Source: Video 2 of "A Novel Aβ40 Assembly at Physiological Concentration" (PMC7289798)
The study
The authors add fluorescently labelled Aβ40 peptide to model lipid membranes on glass, with no cells present, and use TIRF microscopy, super-resolution imaging and AFM to ask how lipid composition affects how the peptide attaches and aggregates. The lipids compared include DLPC (short, 12-carbon chains), POPC (16-18 carbons) and brain total lipid extract.

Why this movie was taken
It is the time-lapse record for the DLPC membrane. 100 nM Aβ40 carrying HiLyte Fluor 647 was added to DLPC on a glass-bottomed well. The greyscale signal is the labelled peptide at or near the surface (brighter means more peptide); the lipid itself is not labelled. TIRF, 60x objective, one image every 2 h for 48 h (25 frames). Three image panels sit side by side without labels; they are probably different areas of the sample, but this is not stated. No clock or scale bar is visible in the frames supplied.

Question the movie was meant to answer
How does the amount and arrangement of Aβ on a DLPC membrane change, if at all, over 48 h?

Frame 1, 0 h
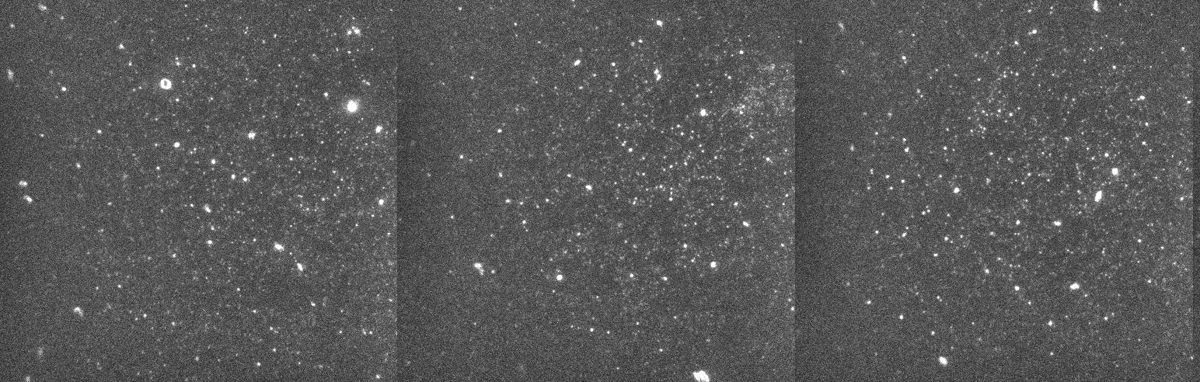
Aβ40, the 40-residue peptide cut from the amyloid precursor protein, is meeting a cell-free DLPC membrane, and at 0 h it is attached sparsely, as separate small deposits. The peptide is amphipathic: its charged N-terminal part favours water, while its hydrophobic C-terminal part can insert among lipid tails. In other work, membranes can concentrate Aβ and seed β-sheet oligomers and fibrils at concentrations too low for ready aggregation in solution, but they can also hold it in non-aggregating states. DLPC has no net charge, and its 12-carbon chains make a thin, fluid bilayer, so the experiment asks whether this surface gathers peptide, drives its growth or lets it go over 48 h.

TIRF reports labelled peptide within roughly 100–200 nm of the glass. All three areas already hold many point-like spots, probably monomers or small oligomers, though spot size cannot separate these. A few larger, brighter bodies are probably aggregates carried in with the stock or peptide bound to lipid clumps; one ring could be a peptide-coated vesicle or an out-of-focus particle. No fibrils or continuous peptide layer are evident. Spots are denser in some regions, which may reflect patchy membrane or uneven illumination.

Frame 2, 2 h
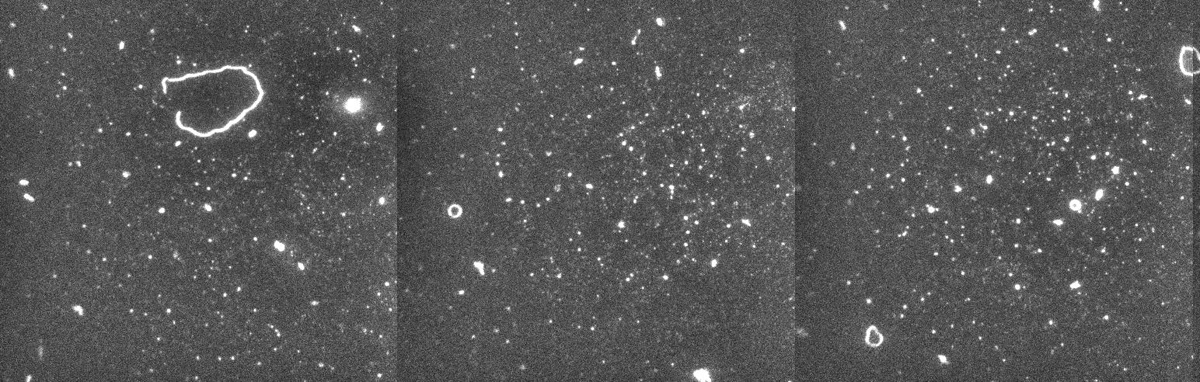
Aβ has begun to assemble into closed and open loops, with bright peptide concentrated in a narrow rim. The clearest is a large loop, about 36 by 25 µm if the scale of the study's brain-lipid movie applies. One of its bright ends lies where the small ring sat at 0 h, so it probably grew outward from that ring, mostly to one side. That makes the ring an early loop rather than the vesicle or out-of-focus particle I suggested. A faint beaded arc spans much of the opening, so the loop may be a nearly closed edge with one peptide-poor stretch. Smaller rings have appeared in the other two areas, so initiation is scattered and not synchronous.

Few bright spots remain inside the loop, but spots also thin out outside it, so a front that sweeps up bound peptide has only weak support. The slight dimming around bright structures follows the display balancing and does not show local depletion. Peptide could instead be lining the edge of a widening membrane hole or lipid patch; in POPC patches another amphipathic peptide prefers exposed edges, where lipids pack loosely (PMC12735085). Unlabelled lipid cannot settle this. A bent fibril explains the closed rings less well.

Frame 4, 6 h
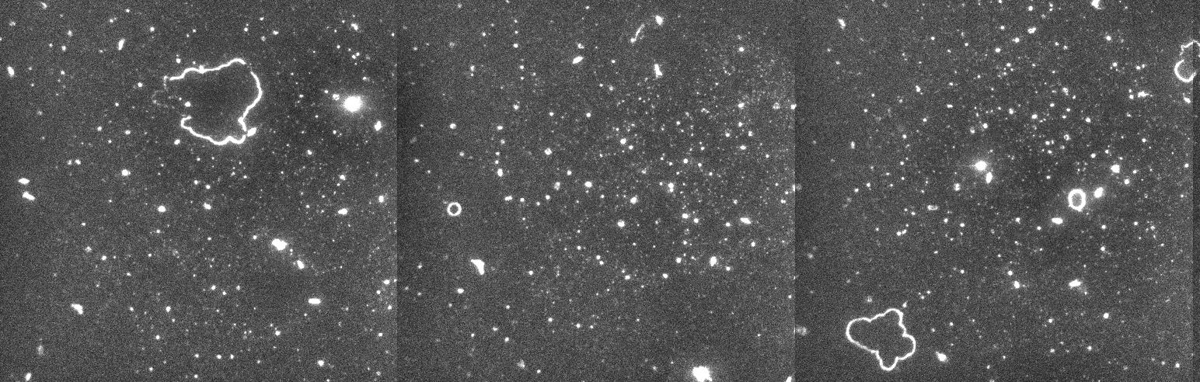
Aβ-rich loops are expanding at very different rates, so local conditions at each rim probably control growth more than the bulk peptide supply. In the third area, one small closed loop becomes an oval by 4 h and then a much larger, lobed loop by 6 h. No trace of its earlier outlines remains inside, so peptide is carried outward with the rim, or leaves and rebinds there. The longer rim also looks thinner, suggesting that peptide is spread along it faster than new peptide joins. A nearby ring widens by 4 h and then stalls, while the ring in the second area hardly changes.

The large loop has slowed: it bulges only locally, reaching a neighbouring deposit and becoming scalloped and broken in places. Its front is probably pinned by deposits or substrate defects and advances between them. A freely relaxing membrane hole should round up, but a pinned hole edge could also be lobed, so that explanation survives. Most other deposits persist without forming loops.

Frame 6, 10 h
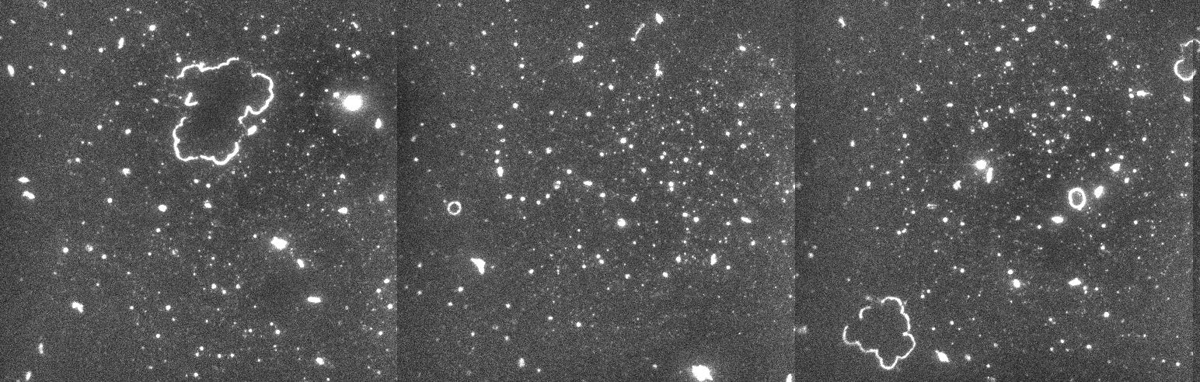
Aβ-rich fronts are advancing in bursts along parts of the rim while neighbouring parts stay anchored. In the large loop, one bulge pushes out by 8 h; by 10 h the adjoining stretch has swung outward too, although its free end stays put. The opposite rim barely moves. The earlier outline beneath these bulges has vanished, which strengthens the case that peptide is carried with the front or leaves and rebinds there.

The rim breaks where moving and stalled stretches meet, notably beside the large deposit, leaving faint threads or gaps. Peptide is probably stretched thin there faster than it is replenished. A membrane hole would keep a continuous edge, but a peptide-poor part could be invisible, so the gaps do not exclude one. A compact deposit in the loop's opening becomes V-shaped, perhaps a new short front.

The lobed loop in the third area moves outward mainly on one side by 8 h, then stalls and breaks further. The small rings hardly widen, so growth remains local.

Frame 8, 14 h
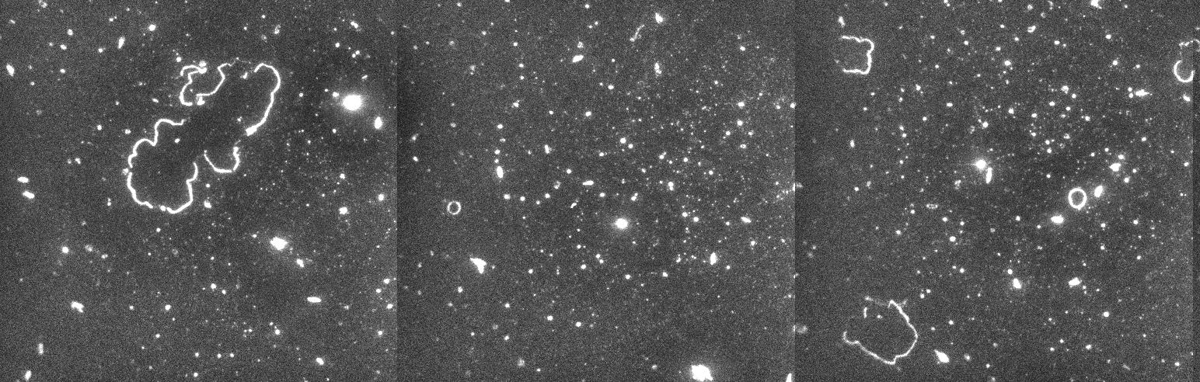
Aβ-rich fronts can still start, advance, detach and reverse this late. In the large loop, the stretch opposite the stalled upper rim swings out into a broad lobe by 12 h, then pushes further more slowly. It passes over a compact deposit that had sat just outside the rim since 0 h and leaves it bright inside the loop, so a moving front does not strip every deposit it crosses. At the large deposit on the other flank, the rim is broken; by 14 h one bright end of the upper stretch has joined the deposit, which persists and probably anchors it.

The V-shaped deposit thickens by 12 h; by 14 h it has opened into curved strands, while part of the upper rim has moved inward to meet it. This weakens a simple widening hole, though local membrane respreading could also move an edge inward.

In the third area, a new ring forms between 10 and 12 h, then by 14 h opens into a bracket as one side disappears. The lobed loop smooths into straighter, thinner stretches by 12 h and stalls, suggesting tension along the rim. The small rings barely change.

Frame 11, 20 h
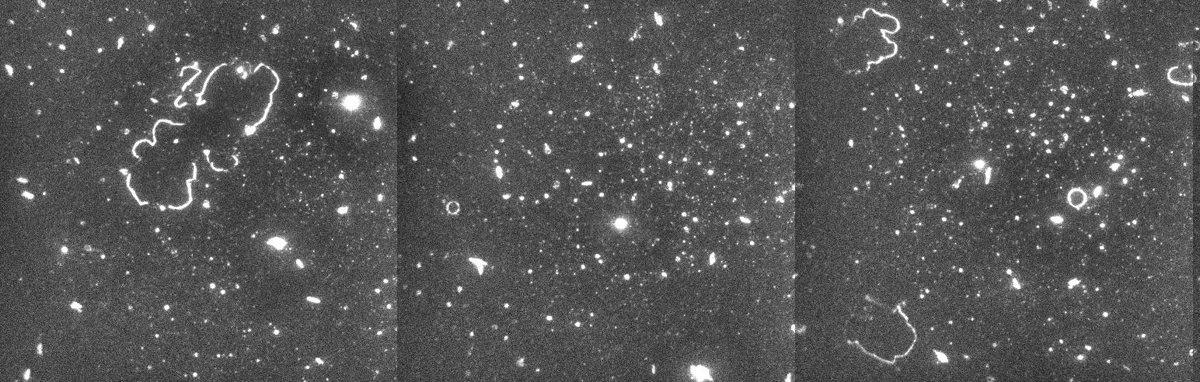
Aβ-rich fronts are now diverging: the youngest loops still advance while older ones break up and stall. In the third area, the bracket moves outward on its intact side from 14 to 18 h. By 20 h it has folded into two lobes around a notch, so one point was probably pinned while its neighbours advanced. A faint thread trails from its lower end from 18 h, perhaps peptide stretched thin or shed. The partial loop at that area's edge also shifts inward into the field, mostly after 16 h. Open fronts can therefore travel without a visibly complete rim.

The large loop splits along its left lobe by 16 h, and the gap persists while the adjoining lower arc creeps slightly outward. The strands on its upper side rearrange by 16 h, then hold. These pieces neither retract nor round up, so surface attachment probably outweighs rim tension. The older lobed loop stays in place but loses peptide along its broken side. The small rings remain unchanged, which again points to local control.

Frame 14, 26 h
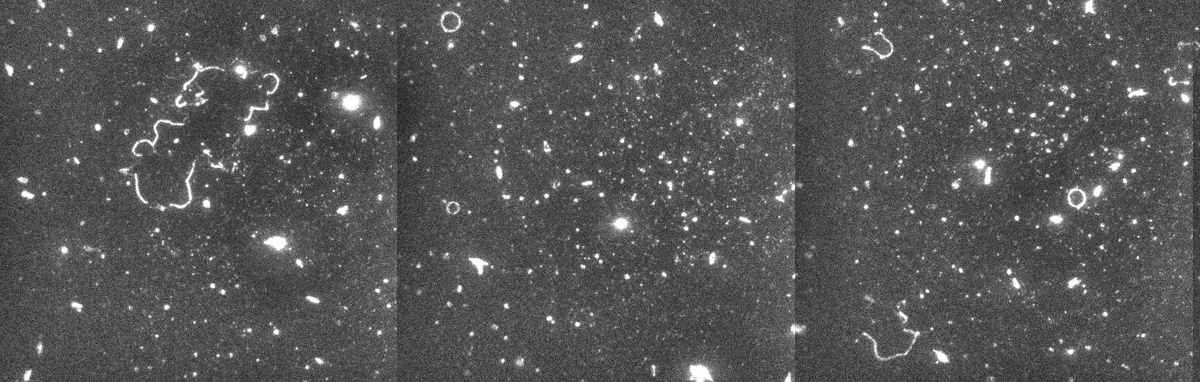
Aβ-rich loops are now losing ground overall, although new ones can still start. In the large loop, the upper stretch swings outward by 24 h, leaving fragments behind. The long far arc holds until then, but by 26 h has split into a hook and a zigzag that cuts inward and is detached from its deposit. The short lower strand disperses into puncta from 22 h. Pins probably gave way one by one.

In the third area, the young two-lobed bracket draws inward and shortens to a small hook, the loop at the edge fragments, and the old lobed loop shrinks to a shallow cup. My age-based divergence therefore fails. Peptide probably compacts, desorbs or leaves the TIRF layer; bleaching is less likely because many deposits and the older rings stay bright.

The second area gains a lobed ring by 22 h that rounds up by 26 h. This suggests rim tension can prevail where pinning is weak, qualifying my view that attachment dominates. A membrane hole edge could also round up.

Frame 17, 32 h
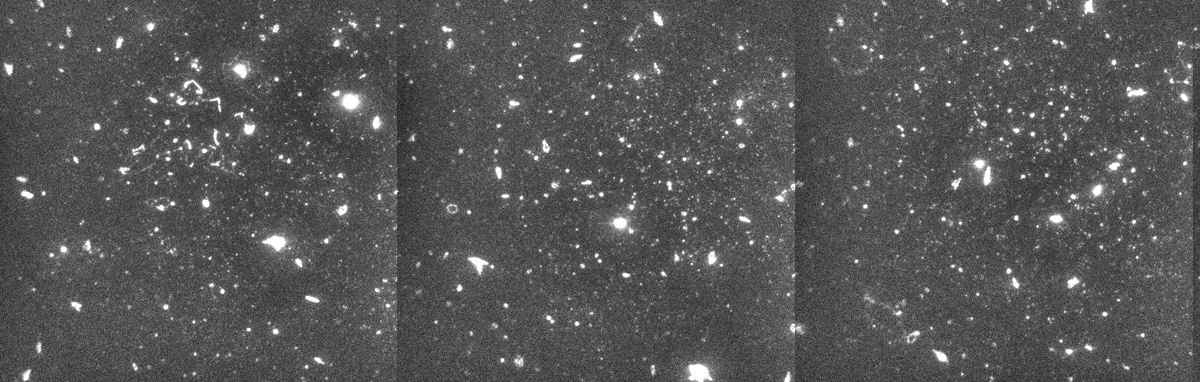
Aβ-rich rims are now collapsing inward in all three areas, so contraction has largely replaced growth. In the large loop, the lower cup snaps to a V by 28 h, straight-sided between anchors, then folds against the opposite side by 30 h. The upper strand sags inward too, and by 32 h only short hooks, thin traces and puncta remain. Straight segments meeting at sharp corners suggest tension between pins, against my earlier view that attachment outweighs it.

Closed rings also fail, and they leave their peptide behind. The second area's upper ring shrinks by 28 h and is a compact spot by 30 h. The third area's long-stable ring narrows by 30 h; by 32 h it is a small spot inside the old outline, with a beaded arc along its lower side. Nearby, the cup narrows stepwise to a tiny ring. The second area's lower ring is slowly tightening as well. Some rim peptide therefore compacts as its edge shortens, although some could also leave the TIRF layer. Faint traces along former outlines, including a beaded arc where the bracket stood, show that some stays in place. A closing membrane hole or a shrinking lipid patch could drive all of this; unlabelled lipid cannot say which.

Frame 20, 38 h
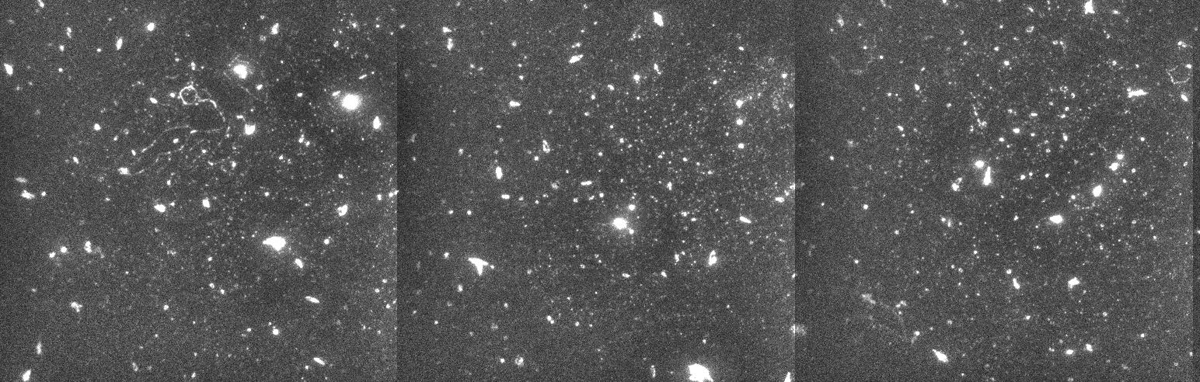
Aβ is now reorganising rather than simply collapsing: in the large loop, short bright hooks give way to a network of thin, beaded threads. The first strands were already visible at 30–32 h; by 34 h more connect the fragments and run along the lower flank, and much of this layout persists to 38 h. Peptide has probably spread out of compact pieces along lines, perhaps lipid edges or earlier rim tracks; thin fibrils are possible but cannot be resolved here. The upper hooks become a scalloped arc, are disrupted at 36 h, then form a nearly closed ring by 38 h, so my picture of prevailing contraction was too one-directional.

Elsewhere closed rims end as compact deposits. The second area's long-lived small ring closes to a bright spot at its own site by 34 h, which persists, and in the third area the tiny ring closes to a compact spot with a short tail. This is how a closing hole edge, or a vanishing lipid patch, would gather its rim peptide. In the third area the beaded outline left by the bracket is most complete at 34 h and then fades, while the loop at the edge re-forms. The second area's hazy, finely punctate patch, present faintly since 0 h, starts to strengthen by 38 h, so that region probably binds small clusters more readily.

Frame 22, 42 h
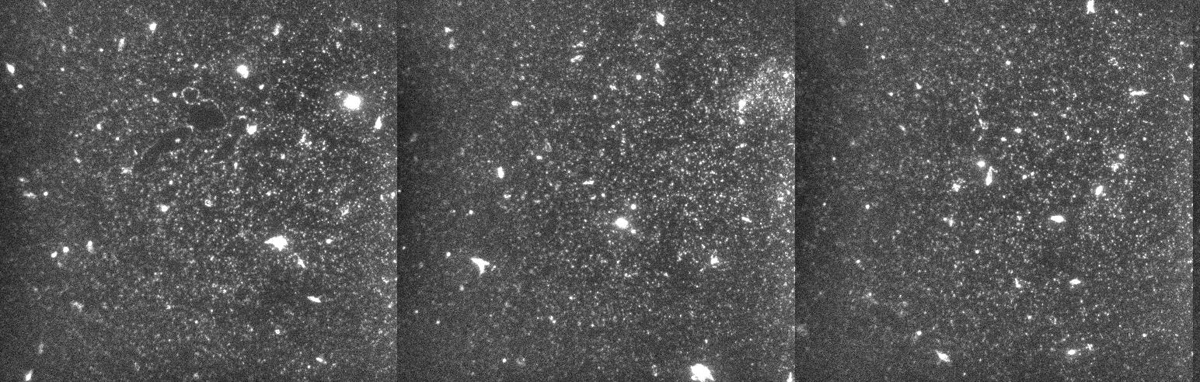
Aβ has switched from local rim remodelling to widespread surface deposition: fine puncta multiply in all three areas, rising by about a third by 40 h and to roughly twice the 38 h number by 42 h. This near-synchronous rise, unlike the scattered loops, suggests a shared cause, perhaps oligomers arriving from solution, or bound peptide clustering after a slow membrane change. Compact deposits look dimmer by 42 h, but typically by no more than the display contrast has dropped, so they give no sign of a general release of peptide. The second area's hazy patch brightens most, as the existing cluster-rich region keeps gaining puncta. Sharper focus could contribute, but would not create the sharply bounded gaps.

In the large loop, puncta avoid a rounded patch under the scalloped arc and an elongated one between the left threads. These threads are therefore probably boundaries between surfaces that bind Aβ differently, which weakens my thin-fibril suggestion. Bare glass inside membrane holes fits, as does a step between areas with different numbers of lipid layers; either strengthens the edge explanation for the loops.

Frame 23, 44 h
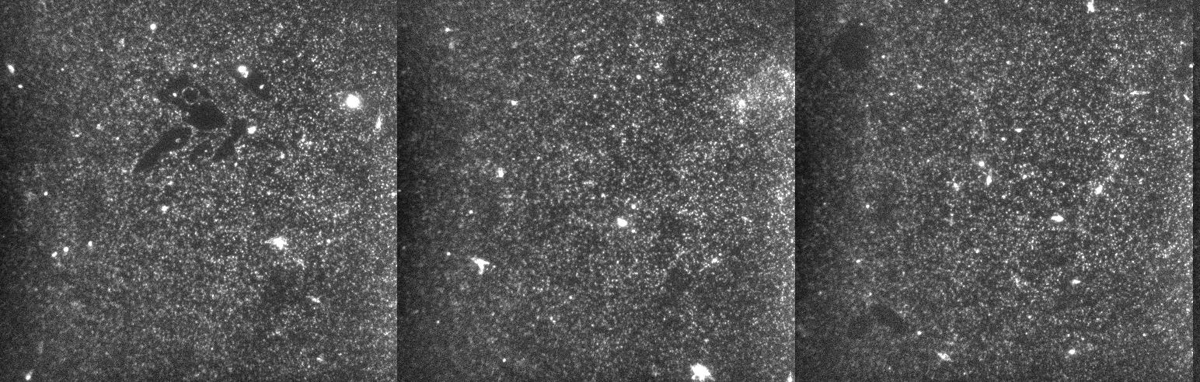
Aβ is still covering the surface: fine puncta become denser and more even in all three areas, and the layer gains strongly against both the peptide-free patches and the persistent deposits. Most compact deposits and the scalloped rim look smaller and dimmer, but typically only in step with a fall in display contrast as the layer brightens. The deposits therefore need not be losing peptide, and free peptide arriving from solution is the likelier source of so many new clusters; clustering of already bound peptide could add to them.

The peptide-free patches become sharper and more numerous. Around the large loop, the rounded and elongated patches persist, and others now stand out beside nearby deposits; the third area shows a rounded patch where the bracket's beaded outline lay and an arched one at the old lobed loop. Some were probably hidden until their surroundings filled with peptide, so they need not have opened now. Their rims are no longer brighter than the new layer, so late binding favours the surrounding surface over its edge, the reverse of the loop stage. Bare glass or a different number of lipid layers both remain possible.

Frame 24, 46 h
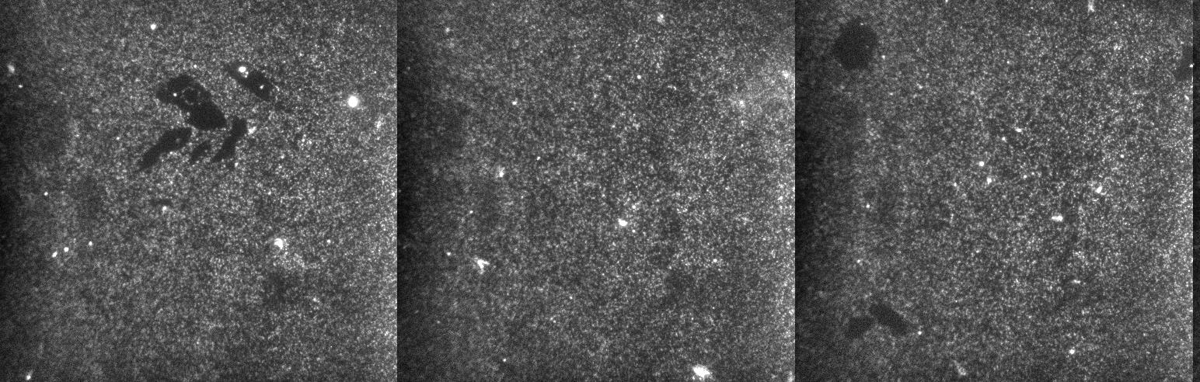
Aβ now forms a nearly continuous, finely grained layer in all three areas: the separate puncta of 44 h have merged into a denser, more even background. Allowing for the lower display contrast, the layer's signal above the peptide-free patches roughly doubles in these 2 h, so peptide is still accumulating near the surface. Most remaining deposits look smaller only because of that scaling, the star-shaped one among them. The spindle-shaped deposit fades more than scaling predicts and becomes a faint cluster, so release from stores is real but local, and solution probably supplies most of the layer. Slight defocus could soften the puncta, but the patch edges stay sharp.

The peptide-free patches stand out more strongly. In the large loop, the upper patches join into one jagged patch; the small ring within it breaks into faint beads, and a few compact spots persist inside. The patches keep angular outlines, which fits lipid edges pinned to the substrate, with the layer now filling the surface right up to them. Bare glass remains plausible, but a different lipid layer is not excluded.

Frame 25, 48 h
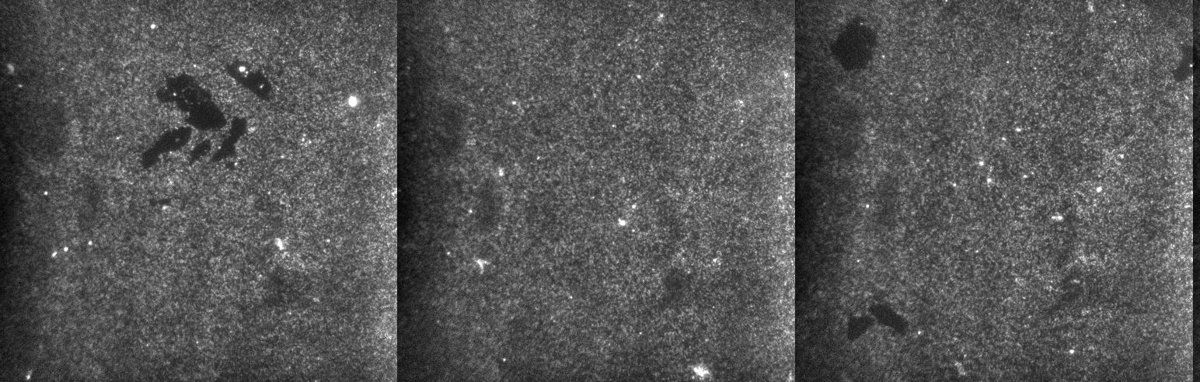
Aβ is still building up while its arrangement settles: the layer becomes finer and more even in all three areas, with weaker contrast between grains. Measured against the persistent deposits or the image noise, its signal above the peptide-free patches grows by roughly 1.6 to 1.9 times in the last 2 h, so binding has not reached a plateau. Clusters have probably filled the gaps between stronger ones; a slight loss of focus could add to the smoothing. Most compact deposits persist, and their dimming mainly follows the display contrast. The second area's hazy patch blends in as its surroundings catch up.

The peptide-free patches keep nearly the same angular outlines and do not fill, so they probably mark a lasting difference in surface. Unlabelled lipid cannot show whether this is glass against membrane, where glass can itself adsorb peptide, or one number of lipid layers against another. Soft dim areas recur at matching positions in each field, and the brain-lipid movie has similar shading, so they are optical.

Over 48 h, Aβ has gone from sparse deposits through mobile, reversible loops to a broad granular layer, without resolvable fibrils. Near-surface peptide very probably increases at the end, although the display scaling prevents an absolute amount.

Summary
Aβ40 binds through its amphipathic chain, and here it passes through compact deposits, thin mobile rims and finally a dispersed surface layer. At 0 h it sat as sparse spots. From 2 h it lined scattered loops, which advanced in bursts, anchored at some points and moving at others. New loops still started by 12 and 22 h. From about 24 h many rims broke, and by 34 h the small closed rings had each collapsed to a compact spot. Between 34 and 38 h, faint threads and partial rings re-formed. From 40 h fine puncta multiplied in all three areas, and by 46–48 h they made a nearly continuous granular layer. Most deposits persisted; their late dimming is mainly a display effect.

Sharp peptide-poor patches remained where several loops had been. Rims therefore probably marked lipid edges, with Aβ gathering there. The same study's captions and schematic place Aβ at the edges of DLPC patches, drawn as lipid multilayers. Lipid is unlabelled here, so for this movie it remains an inference.

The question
The movie answers most of it. Arrangement clearly changes: separate spots (0 h), Aβ-lined loops (10 h), broken and shrinking loops (26 h), widespread puncta with peptide-poor patches (42 h), then a broad granular layer (48 h). No fibrils are resolvable, and late Aβ favours many small clusters, although their size and structure lie below the resolution here.

Amount can be judged only in relative terms, because the display is rebalanced in each frame. Against persistent deposits or image noise, the layer's signal above the peptide-poor patches grows several-fold from 42 to 48 h and is still rising, so near-surface peptide very probably increases. In the companion brain-lipid movie, peptide builds an even layer without visible loops and its signal peaks near 36 h. Large loops thus fit the DLPC surface, while a late layer is not unique to it. Preparation could still differ, and POPC and peptide-free membranes were not available for comparison.

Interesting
Late peptide-poor patches overlap former loop sites in the first and third areas, whereas small rings that closed left compact spots and no obvious patch. Loops may be Aβ-decorated edges of holes or stacked lipid patches, and vanished rings closed holes. Moderately confident; image labelled lipid alongside Aβ, and use AFM to measure height across a patch.

Rims moved in bursts, then pulled into straight segments between fixed points. This could be line tension working against pinning; in stacked bilayers, pinning between layers has been linked to lobed, floral ruptures (PMC5102442), and straight segments between fixed points also appear in the study's cholesterol-doped DLPC movie. Moderately confident about pinning, less about tension; image every few minutes and compare smoother or polymer-cushioned supports, with peptide-free membranes as controls.

Puncta rose almost together in all areas after 38 h while most deposits kept their signal, which points to supply from solution. Bound Aβ may have crossed a threshold, or lipid may have changed. Low confidence in the trigger; wash out free peptide at 36 h, calibrate intensity, and use photobleaching steps and recovery to measure cluster size and exchange.

